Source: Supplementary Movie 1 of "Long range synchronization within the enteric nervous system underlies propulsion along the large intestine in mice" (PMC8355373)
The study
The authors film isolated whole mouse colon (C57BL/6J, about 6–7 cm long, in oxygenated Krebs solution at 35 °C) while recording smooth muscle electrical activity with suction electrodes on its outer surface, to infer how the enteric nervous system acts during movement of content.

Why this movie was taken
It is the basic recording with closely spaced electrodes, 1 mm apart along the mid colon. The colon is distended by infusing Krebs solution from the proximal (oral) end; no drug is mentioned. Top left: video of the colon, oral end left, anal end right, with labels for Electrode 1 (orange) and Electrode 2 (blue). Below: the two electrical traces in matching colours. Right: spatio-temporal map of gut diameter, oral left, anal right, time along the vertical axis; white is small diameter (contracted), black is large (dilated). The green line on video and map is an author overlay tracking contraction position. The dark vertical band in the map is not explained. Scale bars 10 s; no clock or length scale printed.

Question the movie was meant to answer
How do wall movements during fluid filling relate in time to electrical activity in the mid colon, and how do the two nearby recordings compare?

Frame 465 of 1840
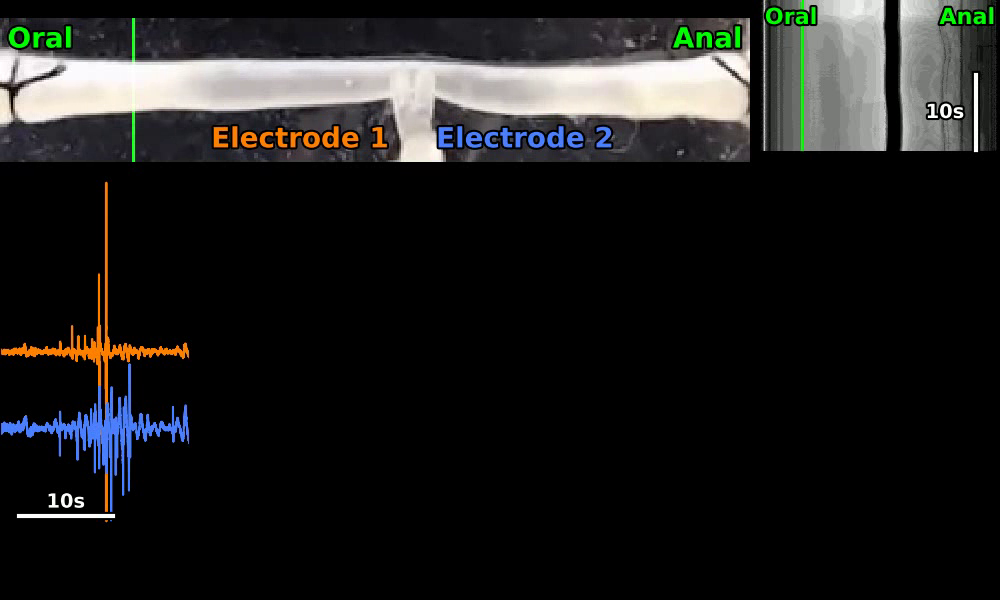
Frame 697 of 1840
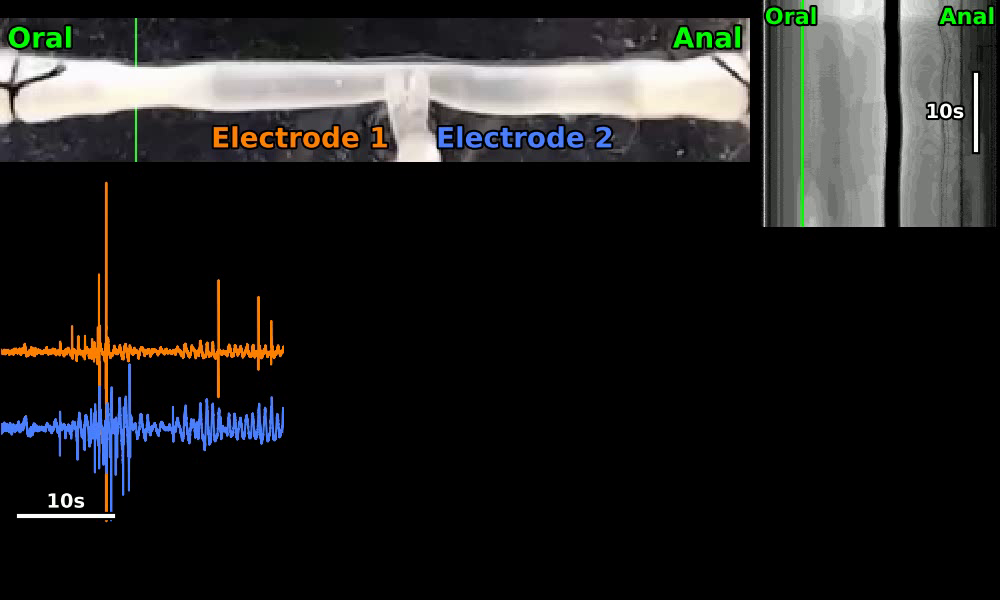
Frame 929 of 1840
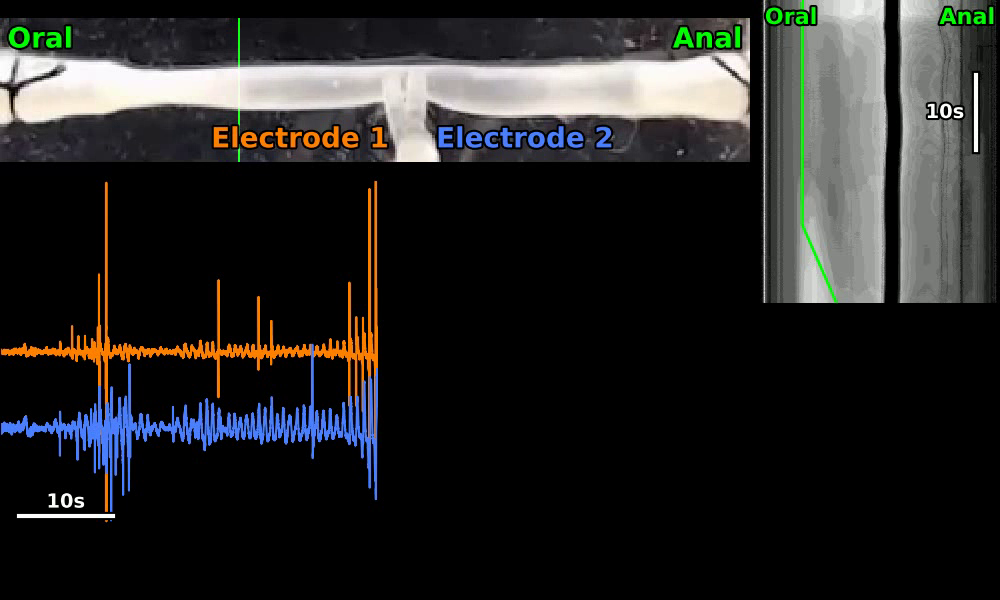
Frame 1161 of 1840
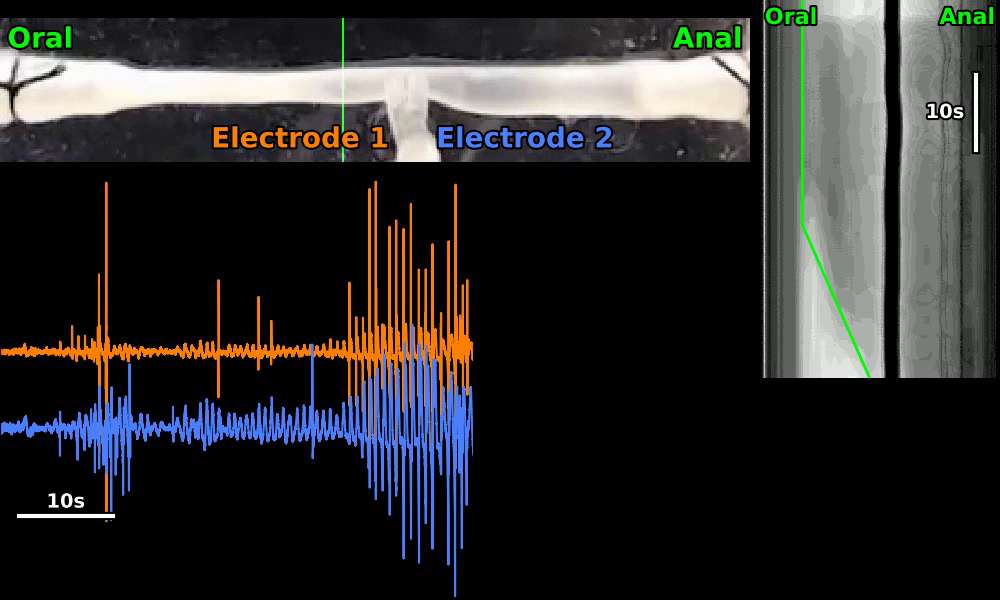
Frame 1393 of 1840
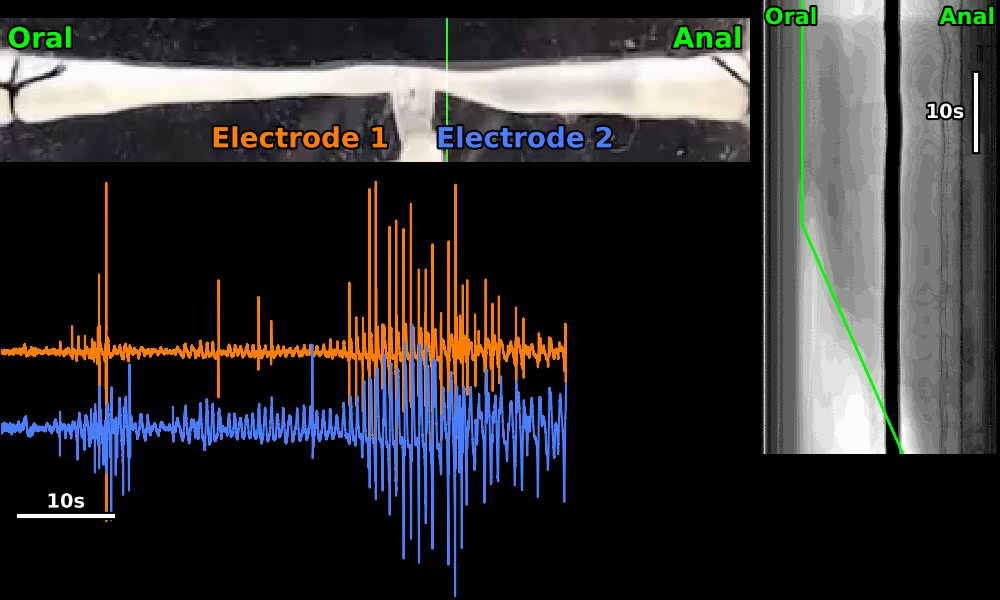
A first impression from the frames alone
A small, nearly simultaneous narrowing of the receiving segment as the strong mid-colon burst begins. Seen: ahead of the tracked front, the widest (darkest) zone of the map ends along a jagged but almost horizontal border at roughly 36-37 s. A uniformly lighter grey replaces it over much of the segment oral to the electrodes. A travelling front would give a sloping border. The step falls within about 1-2 s of the onset of large spikes at both electrodes (about 35 s), while the front is still well short of them. Inference: the burst may cause a weak tone increase along a stretch of colon, before and separate from the propagating squeeze. This would qualify the notes' statement that strong firing gave no obvious local narrowing. The change is only about one grey step, so display quantisation could exaggerate its sharpness, and fluid moving anally past the electrodes could also narrow this segment.

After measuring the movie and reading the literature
Apparent simultaneous gut narrowing is a pixel-stepped front
In one filmed contraction of a mouse colon, a stretch of gut that seemed to narrow all at once as its muscle fired mostly narrowed in sequence; the sharp level border came from a map drawn in one-pixel diameter steps.

Two tests this question needs cannot be run here: luminal pressure, and alignment to burst onset over many contractions. Everything below rests on one contraction in one colon.

The first reader saw wall ahead of the squeeze turn one grey lighter almost at once as the mid-colon muscle began firing strongly, and proposed a weak tightening separate from the travelling squeeze.

The border is in the map. Two grey levels change at 36-37 s and 37.5-40 s over several millimetres without aboral slope, and large spikes begin at about 35 s.

Simultaneous narrowing is not supported. One grey step is one pixel of source video, about 0.13 mm (scale inferred). At full frame rate a hard threshold makes the upper edge jump about 2 display pixels while neighbouring lower edges move the same way. Averaged thresholds give onsets in aboral order in 11 of 11 columns from 220 to 320 px, 29.6 to 36.3 s. The same video shows the infusion step as simultaneous in 13 of 13 columns checked. In the five columns nearest the electrodes, 0 of 5 exceed the error expected from a rigid shift at 37.5-38 s, although 2 of 5 do by 40.5-41 s.

Some results go the other way. Two columns beyond 320 px break the order, and 300-330 px start within about 1 s, close to the timing error. Onset runs faster than the tracked line, about 18 against 11 px/s. Eight of 16 columns precede the large spikes, but only 2 of 16 precede the 32 s discharge onset the authors give. After the earlier burst, anal wall narrowed by about 4 px at 450 and 550 px while also shifting.

Other recordings: 0 of 2 show a segment-wide step. In Movie 3 all four column groups widened slightly as proximal firing grew. In Movie 5 one of four narrowed reversibly at onset, and two drifted narrower later.

What is seen, then, is a shallow narrowing that precedes the authors' line, mostly in order. Its cause, muscle or fluid leaving, is untested: the oral segment lost more cross-section than the anal side gained, but outflow is unknown.

Fig. 1b plots this contraction with the feature unlabelled; Fig. 2 has no diameter data. The text says the muscle does not contract simultaneously. Rabbit work that combines pressure with diameter offers the test needed. I score this as a display artefact on an ordinary contraction.

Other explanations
(1) Weak simultaneous tone rise caused by the burst, about 12%. FOR: near-coincident timing; 300-330 px onsets within 1.1 s; narrowing at 450-550 px after the earlier burst, larger than the shift error estimated for oral columns, though those columns also moved 4-5 px vertically and no shift range was computed there. AGAINST: ordered onsets; 0 of 5 columns nearest the electrodes exceed shift error at 37.5-38 s; during the earlier burst 4 of 5 oral columns widened or stayed flat from 9 to 12 s, and 370 px fell only 0.3 px. In Movie 3 grey fell in 4 of 4 column groups (widening) from 13 to 17-18 s as electrode 1 fired, and rose from about 21 s orally first. In Movie 5, 1 of 4 groups rose (143 to 163, 8-12 s) and fell back to 151 at 16 s; but 2 of 4 then rose slowly as the burst continued (151 to 179 and 173 to 186, 16-23 s), which could be tone.
(2) Passive narrowing as fluid leaves, about 12% as main cause. FOR: summed squared width fell 322 to 277 orally and rose 439 to 448 anally, 35-40 s. AGAINST: anal gain is a fifth of the loss, though outflow is unmeasured; drainage would be expected to be simultaneous (inference).
(3) No real narrowing: rejected; 280 px falls 3.5 px between 34 and 39 s, against a shift range of 0.8 px.

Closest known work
Nearest: PMC8355373 (source, opened): same contraction plotted with spikes ahead of the front; it does not, in what was read, measure the foot or mention quantisation. PMC3997013 (passages read): rabbit distal colon, pressure plus diameter; active contraction at the oral end of the bolus, active relaxation up to 30 mm ahead of fast boluses, no clear difference along slow ones (<3 mm/s); its 'passive shortening' is the drainage rival; other species, no electrical recording. PMC3622892 (passages read): method paper for separating active from passive diameter change with pressure. PMC5307310 (passages read): rabbit, simultaneous pressure can come from fast-propagating contractions; similar caution, in manometry. PMC9837477 (passages read): electrodes, diameter maps and manometry in guinea pig; nothing on this step in what was read. What is left as new: nothing biological; only the measured caution that one map step is one source pixel.

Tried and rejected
Single-threshold edge tracking gave fast apparent speeds for small drops (56 and 25 px/s for 0.75 and 1.5 px, against 8-13 px/s for 2.5 px or more); full-rate traces show threshold hops. The first border search followed the green overlay and was redone with it masked; columns that hardly cross levels 128 or 140.5 are unreliable there. The first Movie 3/5 script crashed; a check uses bar lengths entered by hand. A first shift test on one frame gave 0.2-0.7 px orally and about 2 px at anal x=500; the wider one, three frames and 11 oral columns, gave 0.6-1.0 px and replaces it.

